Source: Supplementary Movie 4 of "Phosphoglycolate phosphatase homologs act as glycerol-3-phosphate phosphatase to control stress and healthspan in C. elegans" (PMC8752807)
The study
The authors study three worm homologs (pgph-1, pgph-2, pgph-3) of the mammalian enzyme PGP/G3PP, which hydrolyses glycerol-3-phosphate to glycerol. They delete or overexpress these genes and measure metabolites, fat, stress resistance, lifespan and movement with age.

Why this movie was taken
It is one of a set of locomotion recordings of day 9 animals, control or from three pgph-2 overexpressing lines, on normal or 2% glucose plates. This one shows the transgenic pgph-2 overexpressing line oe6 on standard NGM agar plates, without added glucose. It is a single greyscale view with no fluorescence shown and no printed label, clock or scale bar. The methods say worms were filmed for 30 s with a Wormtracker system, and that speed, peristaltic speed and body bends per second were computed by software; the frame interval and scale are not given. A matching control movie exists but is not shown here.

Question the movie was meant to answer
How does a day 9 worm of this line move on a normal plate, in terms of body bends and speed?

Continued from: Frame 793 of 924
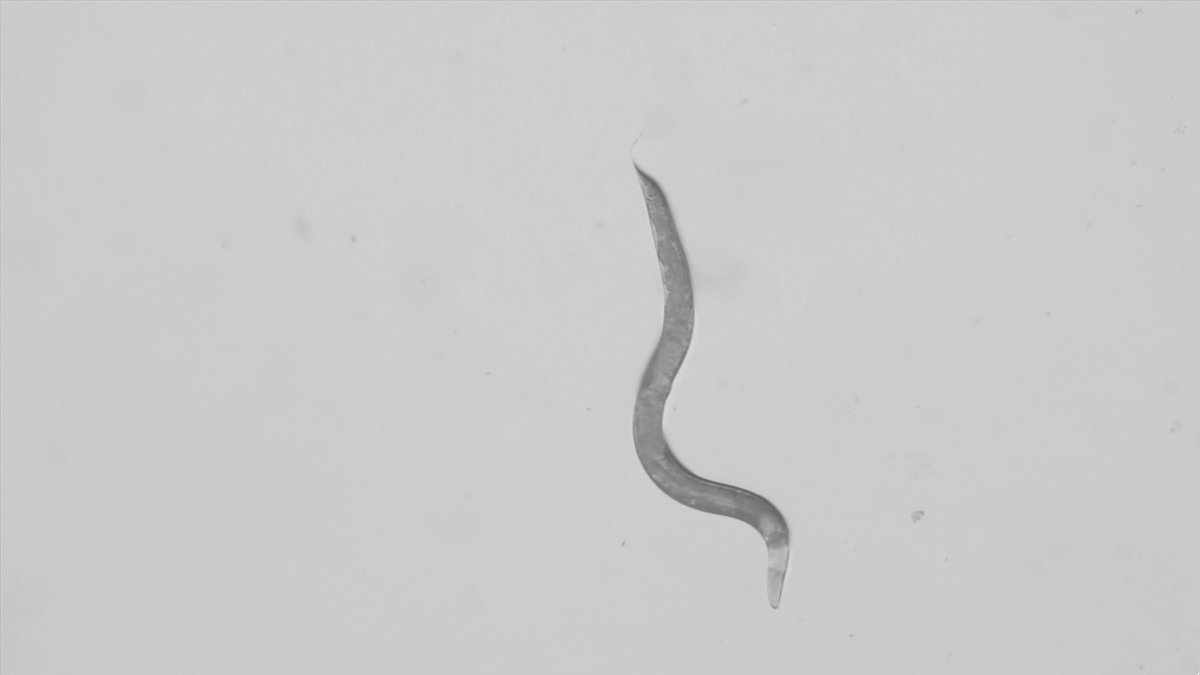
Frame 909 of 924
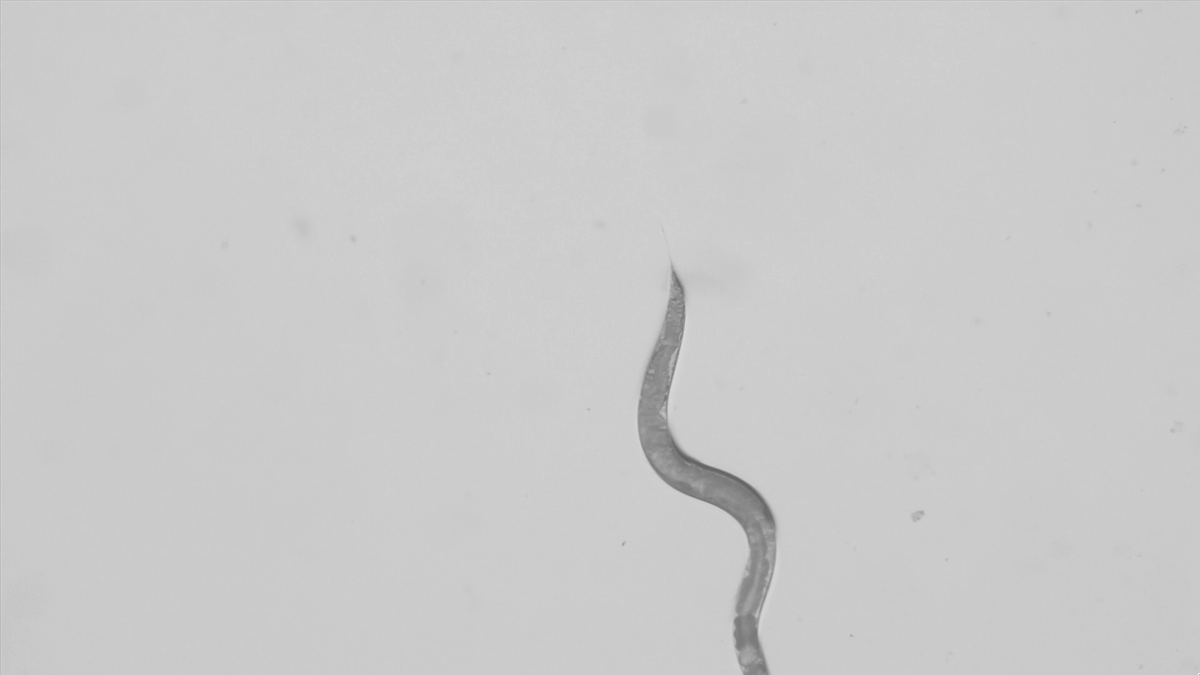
The worm makes another productive crawling stroke, then slows almost to a stop without reversing. Its head deepens the dorsal bend into a hook and opens again. As the tip leaves view, the neck turns ventrally, so the head circuit has probably switched sides, though the head itself can no longer be seen.

The trunk bends stay almost fixed on the agar while the tail base advances about 3.5 body widths in 3.8 s (if the clip spans 30 s). The former midbody ventral bend now lies in the rear trunk, which had been bent dorsally. Ventral muscle there has probably taken over contraction, so relay still reaches the posterior.

Progress peaks at about one width per 0.6 s, then falls to roughly half a width over the last 1.3 s. The bends remain deep and hardly slip, so weak grip does not explain this slowing; wave propagation itself has probably slowed. A behavioural pause or limited endurance could both do this, and only the control could show whether pgph-2 matters.

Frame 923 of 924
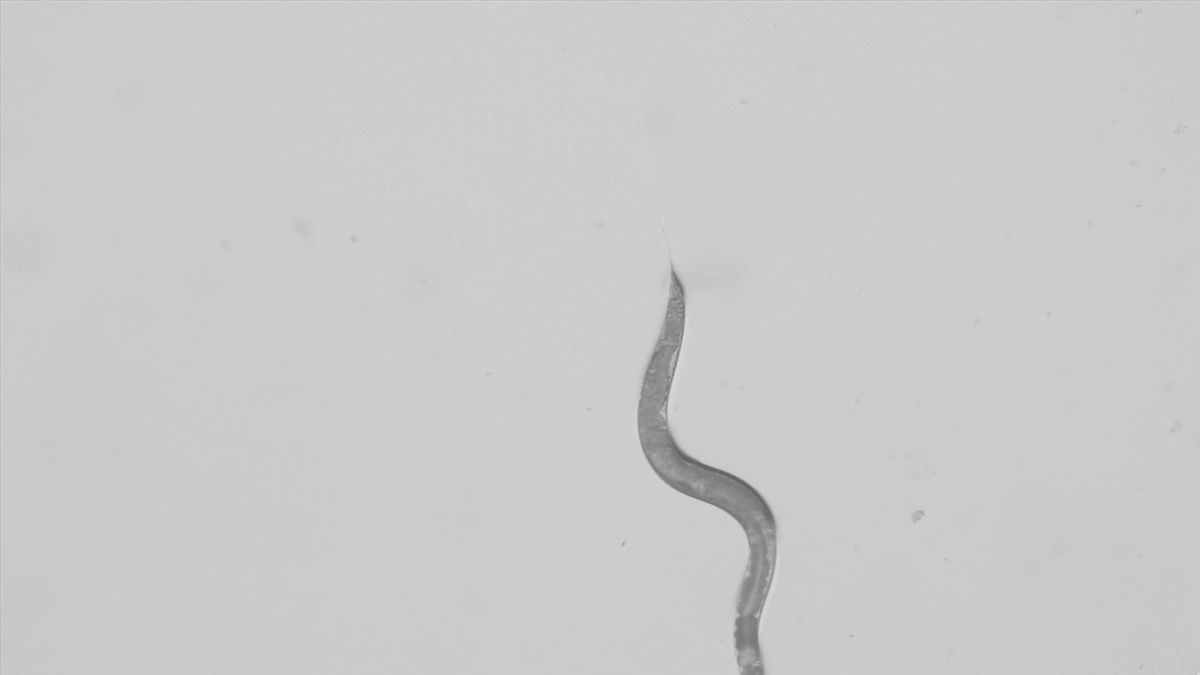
The worm's trunk has now come to a stop, extending the slowing seen just before. Over about 0.45 s (if the clip spans 30 s), the tail base, rear ventral bend and midbody dorsal bend all keep their places on the agar. At the recent peak pace they would have advanced roughly three quarters of a body width. The wave has therefore probably stalled in the trunk, with bends held by sustained muscle tone or simply by surface tension and the groove in the agar.

The neck, however, shifts slightly toward the dorsal side where it leaves view, slightly opening its ventral turn. This may mean head and neck muscles are still active without the movement being relayed backward, but the hidden head prevents a test.

The recording ends in a pause of unknown length, without reversal. This day 9 worm could coordinate full-body waves, but at variable speed and tempo; the control is needed to judge pgph-2's effect.

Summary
The worm crawls by alternating dorsal and ventral body wall muscle contraction, starting at the head and passing backward, probably through proprioceptive coupling by B-type motor neurons (known from other work, PMC8560089). Times assume 924 frames span 30 s.

From 0 to 8.2 s it made about two regular cycles of roughly 4 s, and its bends slipped little on the agar. It then slowed by about half, just before the light briefly dimmed, so the dimming did not start the slowing. Around 11 to 12 s the stage moved, and apparent backward motion came from the tracker. From 12 to 22 s the head kept switching sides, but each cycle lengthened, rear bends flattened and slip rose to about half of the wave's travel. From about 24 s deeper bending returned through the trunk and slip almost vanished, although the head rhythm stayed slow. A last productive stroke was followed by slowing from about 28 s and a trunk stall at the end, although the neck still shifted.

No reversal was seen. Neuromuscular relay therefore reached the rear at day 9, but its output varied.

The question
This movie answers the question partly. The worm crawls forward with coordinated full-body waves. Head cycles, timed from one ventral switch to the next, lengthened steadily from 4.1 through 4.3, 4.7 and 5.3 to 6.4 s, or from about 0.5 to 0.3 bends/s if each side counts separately. Speed was about 0.10 body lengths/s over the first 8 s, 0.06 just before the stage moved, 0.035 at its slowest stretch (frames 561 to 677), 0.07 on recovery (677 to 793), and zero in the final stall. These are rough estimates: frame interval and scale are not given, and stage motion must be excluded.

In the matching control clip, one day 9 worm moved forward by only about a sixth of its body length in the whole recording, with shallow, irregular head bends and a slight backward slide at the end. The direction would fit better movement in this line, but one worm per group, with different body size and agar surface, cannot show that pgph-2 overexpression is the cause.

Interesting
1. Slip followed bend depth. It was about 10 to 15% of wave travel while bends were deep early on, about half when they were shallowest, and under 20% once they deepened again. Speed did not fully return because tempo stayed slow, so bend depth and rhythm may limit this animal separately. Confidence is moderate. Tracking curvature, slip and tempo together in many worms of several ages, on agar of different stiffness, would test it.

2. The neck shifted while the trunk stayed still at the end, after the rear had earlier straightened and recovered. Head drive may sometimes fail to be relayed, or this may be an ordinary behavioural pause. Confidence is low, because the head was hidden and the stall short. Calcium imaging of B-type motor neurons and muscle during longer recordings, with optogenetic stimulation of the stalled trunk, could separate weak relay from weak muscle.

3. Stage shifts brought no reversal, and the wave kept passing backward during them. Touch sensitivity may be reduced with age; tap responses are known to habituate faster in older worms (PMC3750945). The stimulus may also simply have been too weak. Confidence is low. Calibrated plate taps given to young and day 9 worms, control and overexpressing, would distinguish these.

